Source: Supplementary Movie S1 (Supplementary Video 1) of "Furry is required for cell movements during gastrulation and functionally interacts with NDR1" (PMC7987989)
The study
The authors block translation of fry in Xenopus laevis embryos with an antisense morpholino (fry-MO), injected into both dorsal blastomeres at the 4-cell stage, and examine gastrulation and body axis formation.

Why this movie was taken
To follow the blastopore in whole living embryos over time, complementing measurements on fixed embryos. The blastopore is the ring of involuting cells around the yolky vegetal endoderm. Three panels, one embryo each: left, uninjected; middle and right, two different embryos given fry-MO (15 ng). Greyscale images of the embryo surface, with no fluorescent marker described. Embryos sit in a custom acrylic chamber in 0.1 X MMR at 18 °C. One image every 3 min; the printed clock runs from 0 to 747 min. Filming begins at late blastula (stage 9) and continues into neurulation (stage 15). No scale bar; the orientation of each embryo is not stated.

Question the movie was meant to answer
How do the formation and closure of the blastopore, in shape and timing, compare between uninjected and fry-MO embryos?

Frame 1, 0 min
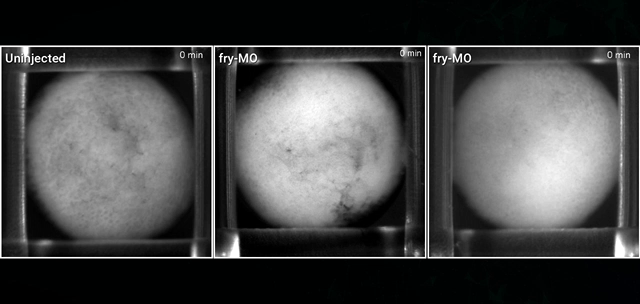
Each embryo is a late blastula: an animal cap roofing a blastocoel, a mass of large yolky vegetal cells, and between them the marginal zone, which holds the prospective mesoderm. In Xenopus, gastrulation normally becomes visible when bottle cells on the dorsal side constrict their apices, concentrating cortical pigment into a dark line and bending the surface inward. That groove spreads laterally and ventrally into a ring. Mesoderm and endoderm involute over its lip, while convergent extension and convergent thickening help squeeze the ring shut over the yolk. Because the morpholino went into both dorsal blastomeres, it should deplete Furry mainly where this process begins and where the axial mesoderm forms. The movie therefore asks whether the lip forms, spreads and closes normally without it.

For now, none of the three embryos shows a recognisable blastopore. The pale, mostly unpigmented surfaces suggest that yolky vegetal cells face the camera. The irregular dark patches, strongest near one margin of the middle fry-MO embryo, are probably pigment carried in with cleavage furrows; early bottle cells are possible there, but no continuous groove confirms them. Pigment already differs between embryos, so only a coherent, deepening line will count as a lip. Furry loss has no readable effect yet.

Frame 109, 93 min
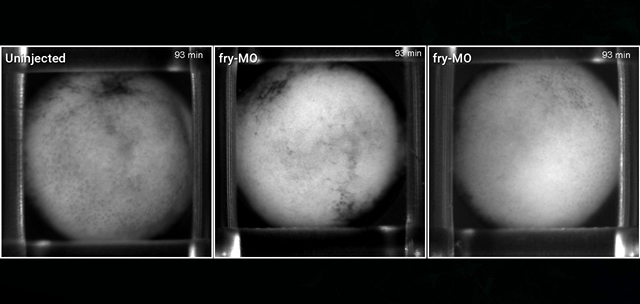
The bottle cells are probably starting to constrict their apices in all three embryos, which crowds cortical pigment into smaller, darker cell surfaces. In the uninjected embryo, faint streaks appear near one margin by about 45-63 min, then thicken quickly into a dense patch with branches running sideways by 93 min. Older vegetal markings stay almost in place, so whole-embryo rotation does not explain this, although pigmented marginal cells moving vegetally could contribute. The site is probably dorsal, where bottle cells normally form first.

Both fry-MO embryos also gain pigment at one margin: a cluster of dark spots in the middle embryo, and fainter, scattered specks in the right one. Furry depletion therefore does not seem to abolish the onset of constriction. The patches look less consolidated than in the control, but starting pigment and viewing angle differ, and no embryo has a continuous groove yet. The middle embryo's original dark patch barely changed, making it an unlikely bottle-cell site.

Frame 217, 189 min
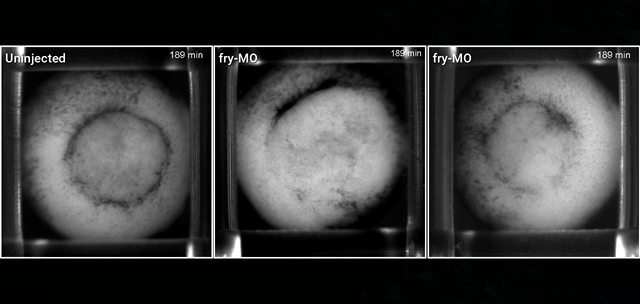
The control's marginal zone has now formed a complete blastopore and is closing it. Bottle-cell formation spread sideways from the early patch by 126 min, the ring joined on the opposite side by about 156 min, and by 189 min it has narrowed around the yolky endoderm. The early patch, now confirmed as the probable dorsal lip, lost its dense pigment after 156 min, which fits bottle cells moving inside as the lip rolls over them.

The middle fry-MO embryo forms a deep, continuous groove on one side, so its bottle cells can constrict and invaginate. Between about 126 and 186 min this groove advances over the yolk as far as the control's dorsal lip does, so involution has probably begun there too. Its pigment stays at the surface, however, and no ring is visible: the lip has not spread round the embryo, although a tilted view could hide part of it. Pigment strands now extend from its old opposite patch, so a late ventral lip there is possible after all.

The right fry-MO embryo makes a ring of roughly control size, but a broken, diffuse one, suggesting poorly coordinated constriction or late consolidation.

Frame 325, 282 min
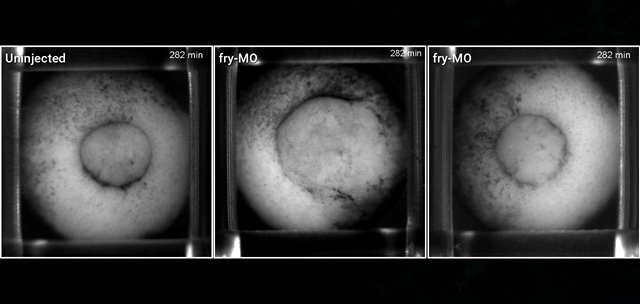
The control's blastopore keeps closing steadily: by 282 min it is a quarter to nearly a third narrower than at 189 min, as the marginal zone probably converges around the yolk while mesoderm involutes. Pigment persists longest on the lip opposite the probable dorsal side, as expected of later-forming ventral bottle cells.

The right fry-MO embryo consolidates its broken ring into a smooth, continuous lip and loses its dense pigment patch mainly after 252 min, so late consolidation fits better than lasting disorganised constriction. Its ring started slightly smaller than the control's and loses only about a fifth of its diameter, with almost no change after about 270 min. The two are therefore equal in size at 282 min because the control is closing faster.

The middle embryo's dorsal lip slows after about 186 min, advancing about half as far as the control's. The lip spreads down one flank and creeps over nearly stationary vegetal markings, while groove pigment thins, probably as bottle cells move inside, roughly 100 min after the control's dorsal lip did so. Its yolk field is about one and a half times as wide as the control's, and the opposite margin still shows only scattered strands. The two depleted embryos differ, so uneven knockdown or variation between embryos is possible.

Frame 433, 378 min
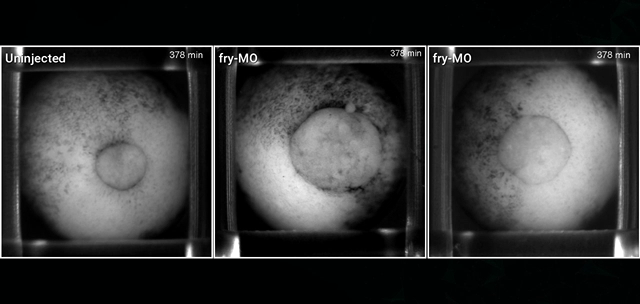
The right fry-MO embryo has paused blastopore closure. Its lip loses pigment and becomes smooth and faint by about 345 min, yet its diameter holds or widens slightly until about 360 min, with the probable dorsal lip slipping back a little, and is only just below its 282 min size at 378 min; the control's shrinks by nearly a third. In other Xenopus work, convergent thickening alone can close a blastopore, and convergent extension of involuted mesoderm adds increasing force from the midgastrula on (PMC5896886). Weak dorsal convergence is thus a plausible cause here, but the surface view cannot show those cells.

The middle embryo's marginal zone now completes its ring. The flank lips advance and the old opposite pigment patch, little changed in position, joins the rim by 345-378 min, making it a probable late ventral lip. Full encirclement comes roughly 200 min after the control's. The yolk field is shrinking but is now nearly twice the control's width, because the control closes faster. A pale, round body sits on one flank of the lip from about 330 min, then relocates abruptly toward the dorsal lip between 360 and 363 min. Such a jump suggests a shed cell, loose beside the embryo, rather than one fixed in the lip.

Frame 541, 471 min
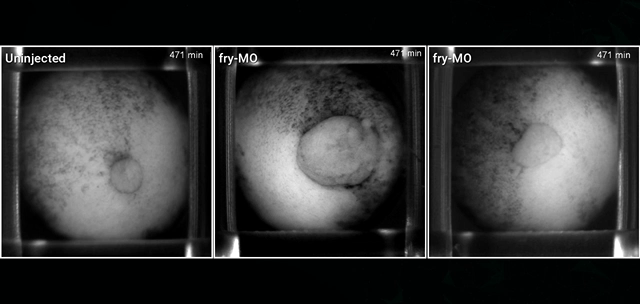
All three marginal zones are now closing their blastopores. The right fry-MO embryo's closure resumes: from about 393 min its lip closes steadily, cutting the ring's diameter by about a third, a similar proportion to the control. Most of this comes from the pigmented lip opposite its probable dorsal side. The rim loses its roundness and becomes angular, flattened along that pigmented side, so the pull around the ring is probably uneven. Convergence of involuted mesoderm could drive it, though it is hidden from view.

The control narrows to a small, slightly oval yolk plug, and its advance is led from the other side. The lip where its bottle cells first appeared, probably dorsal, does nearly all the moving while the opposite lip holds still. This dorsal lip is now darkly pigmented again and puckers into a small fold from about 414-426 min, perhaps as surface tissue crowds against it.

The middle fry-MO embryo's rim also contracts, but only by about 15%, leaving its yolk plug over twice the control's width. Forming a complete ring has not brought rapid closure. The pale body now stays with the lip as it moves.

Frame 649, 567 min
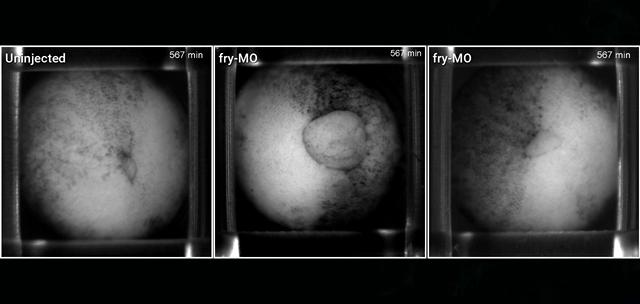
The control's marginal zone is close to finishing blastopore closure, and its margins now come together mainly from two opposite sides. The yolk plug, still oval at 471 min, becomes pointed by about 519 min and by 567 min is a narrow slit, less than half its former width but still two-thirds to four-fifths as long. A slit along the dorsoventral axis is usual in Xenopus (PMC10182286) and fits mediolateral convergence; here the pigmented fold marks its probable dorsal end.

The right fry-MO embryo does the same more slowly: its plug loses over 40% across its short axis and about a quarter along the long one, leaving a wider wedge. Its convergence therefore seems delayed rather than absent.

The middle embryo still has a broad, rounded plug, four to five times the control's width. Its ring loses about a fifth of its width, mostly after 519 min. The late lip opposite the probable dorsal side advances most and loses its dark pigment from about 534 min, probably as bottle cells there move inside, while the dorsal edge makes little headway. Wrinkles deepen in the yolky cells around 531-549 min, probably because the tightening ring compresses them. Small pale bodies also appear along the late lip, probably more loosened cells.

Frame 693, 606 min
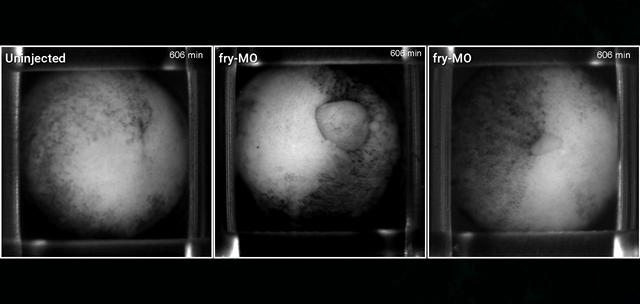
The control's marginal zone has now sealed its blastopore. Its lateral lips meet over the last yolk by about 585-591 min, leaving only a dark seam. The seam and surrounding pigment then shift together, slowly from 591 min and fast from about 600 min, so the whole embryo is probably rotating in its vitelline envelope. In Xenopus, such turning is expected as the archenteron expands at the blastocoel's expense and moves the centre of gravity.

The middle fry-MO embryo turns too, with a brief surge at about 579-591 min and a slow drift afterwards, bringing pigmented tissue into view on one side. It does so with yolk still exposed, so turning does not wait for the blastopore to seal. Its ring keeps contracting, and its plug loses nearly a fifth of its apparent width, although tilting contributes to that figure. One lip straightens, making the rim angular, and creases sharpen in the yolk, consistent with uneven squeezing.

The right fry-MO embryo narrows its wedge only slightly and barely turns. Both depleted embryos therefore still expose yolk after the control has sealed. Slow dorsal convergence remains a plausible cause.

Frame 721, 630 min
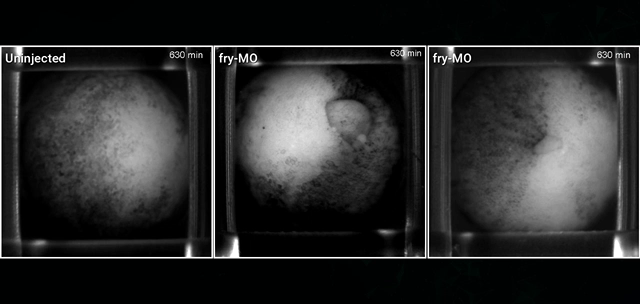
The control embryo, its blastopore sealed, is well into its turn. Pigment patches move together, fastest from about 600 to 615 min, then at about a third of that speed but without stopping. The seam reaches the margin by 612 min and is soon lost from view, as pigmented ectoderm turns in from the opposite side. The seam leaves toward the probable dorsal side, which fits the dorsal side rising if the embryo is seen from below. This supports rotation inside the vitelline envelope, probably from internal redistribution of archenteron, blastocoel and yolk. No neural fold is recognisable on the side now visible, which would then be ventral.

The middle fry-MO embryo turns more slowly, yet its marginal zone keeps closing. The plug's apparent width falls by nearly a fifth and its length by about a quarter, partly through foreshortening. One end tapers into a narrow groove by about 621 min, so the lips probably meet there first. The pale body jumps to that end between 618 and 621 min, as expected of a loose cell, and smaller ones line the neighbouring lip.

The right embryo neither turns nor seals: its wedge shrinks only slightly, with pigment streaks converging on its tip, suggesting ectoderm still being drawn toward the lip. Closure remains late, not absent, in both depleted embryos.

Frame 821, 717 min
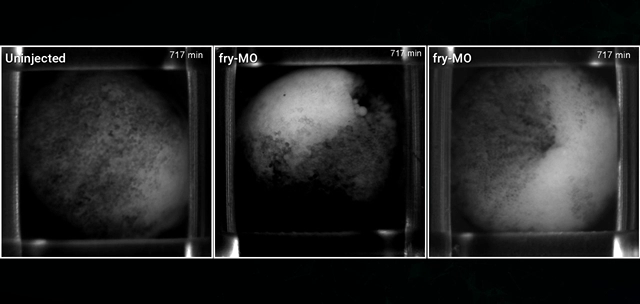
The right fry-MO embryo's marginal zone is now nearly sealing its blastopore. Its yolk wedge shrinks slowly: a clear wedge remains at 690 min, a small triangle at 705 min, and only a thin sliver at 717 min beside the pigmented lip where streaks converge. The control's plug reached this state about 130 min earlier. Convergence here was therefore slow but almost sufficient. The embryo still does not turn; a poorly expanded archenteron could explain this, as could a different starting orientation.

The middle embryo's exposed plug disappears progressively between 642 and about 700 min, leaving a dark notch. The lips probably engulf much of the yolk, but surface marks also shift toward the embryo's edge as it turns, so part of this loss is concealment and full closure cannot be confirmed. The large pale body comes together with the smaller ones already lining the lip, forming a cluster by about 648-657 min; they are probably loose cells gathered as the lips close in.

The control keeps turning, with renewed pace at about 636-654 min, and then slows to almost nothing, bringing more pigmented ectoderm into view. No neural folds are recognisable in any embryo, so these views cannot compare axis formation.

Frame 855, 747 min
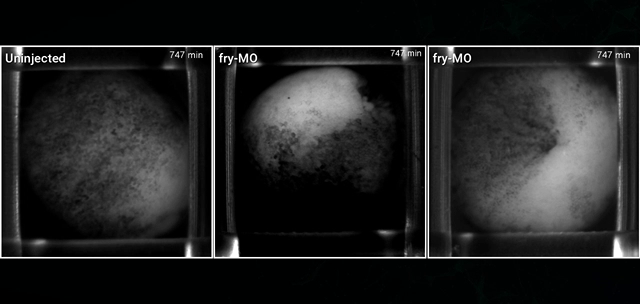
The right fry-MO embryo's marginal zone finishes sealing: the last yolk sliver is no longer recognisable by about 726 min, and pigment streaks still converge on the closed site with no yolk reappearing. Its late closure therefore appears complete by the end.

The middle fry-MO embryo is still turning: its surface pigment drifts steadily toward the notch and carries the loosened, probably shed, cells toward the embryo's edge. A small dark dot that had travelled with the turning surface until about 690 min now lags behind the pigment near it. It could be debris riding on the embryo or between embryo and envelope, so it says little about where the rotation occurs. The turn hides more of the notch, so this embryo's closure remains unconfirmed. The control barely moves now and its outline does not measurably change, so elongation is not visible in this view.

Overall, both depleted embryos formed a lip and ring, but the ring was late in the middle embryo, and both closed after the control, to different degrees. Slow convergence of dorsal mesoderm is plausible, but unseen here, and one embryo per panel cannot separate dose from individual variation.

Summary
Blastopore closure normally combines bottle-cell constriction, involution of marginal-zone tissue and convergence around the yolk; only their surface results are visible here. At 0 min no embryo shows a lip. By 93 min pigment concentrates at one margin in each, probably as bottle cells begin constricting.

The control's ring is complete by about 156 min, narrows to a small plug by 471 min, becomes a slit by 567 min and seals by about 585-591 min. The embryo then turns.

The right fry-MO embryo forms a broken ring by 189 min that consolidates by 282 min. Closure pauses from about 270 min, resumes steadily from about 393 min, and the blastopore shrinks to a sliver by 717 min and appears sealed by about 726 min.

The middle fry-MO embryo makes a groove that at first advances like the control's dorsal lip, then slows after about 186 min; its ring is complete only at about 345-378 min. A broad plug remains at 471 min, and turning hides the outcome.

Dorsal is inferred from where bottle cells first appear. By this label the control's pigmented lip at 282 min is ventral and its fold at 471 min is dorsal.

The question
The movie answers partly. Both fry-MO embryos form a blastopore and close it later than the control. The frames at 189-378 min show the difference in ring formation: nearly on schedule but initially broken in the right embryo, about 200 min late in the middle one. At 471 min the control has a small plug, the right embryo's is about a third wider, and the middle plug is more than twice the control's width. At 630 min the control is sealed and both depleted embryos still expose yolk. The right embryo closes roughly 125-140 min late; the middle one's closure is unconfirmed. Two embryos, without a control-morpholino or rescue panel, cannot establish penetrance, specificity or mechanism.

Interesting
The right fry-MO ring holds its diameter from about 270 min and closes steadily only from about 393 min. Lip formation and later convergence may depend differently on Furry. The pause is clear, its cause uncertain. Late closure also differs in direction: the probable dorsal lip leads in the control, the opposite lip in both depleted embryos (right embryo from about 393 min, middle after 471 min, when slow turning may contribute). Weak dorsal advance after dorsal knockdown would fit, while convergent thickening elsewhere could still close the ring (PMC5896886). Live imaging of labelled mesoderm, with fry mRNA rescue, would test this.

The control turns after sealing, the middle embryo turns with yolk still exposed, and the right embryo seals without turning. Turning is thus not tied to sealing. The right embryo's archenteron may expand poorly, but starting orientation could also explain this, so confidence is low. Sectioning or micro-CT of stage-matched embryos could compare archenteron and blastocoel volumes.

A pale body sits at the middle embryo's lip from about 330 min, jumps along it at 360-363 and 618-621 min, and joins smaller bodies in a cluster by about 657 min, so these are probably loose, shed cells. Furry loss might weaken adhesion or cell survival there, but one embryo makes this a weak inference. Membrane and lineage labels, cadherin and cleaved-caspase staining, and counts of shed cells across many control-MO and rescued embryos would test it.

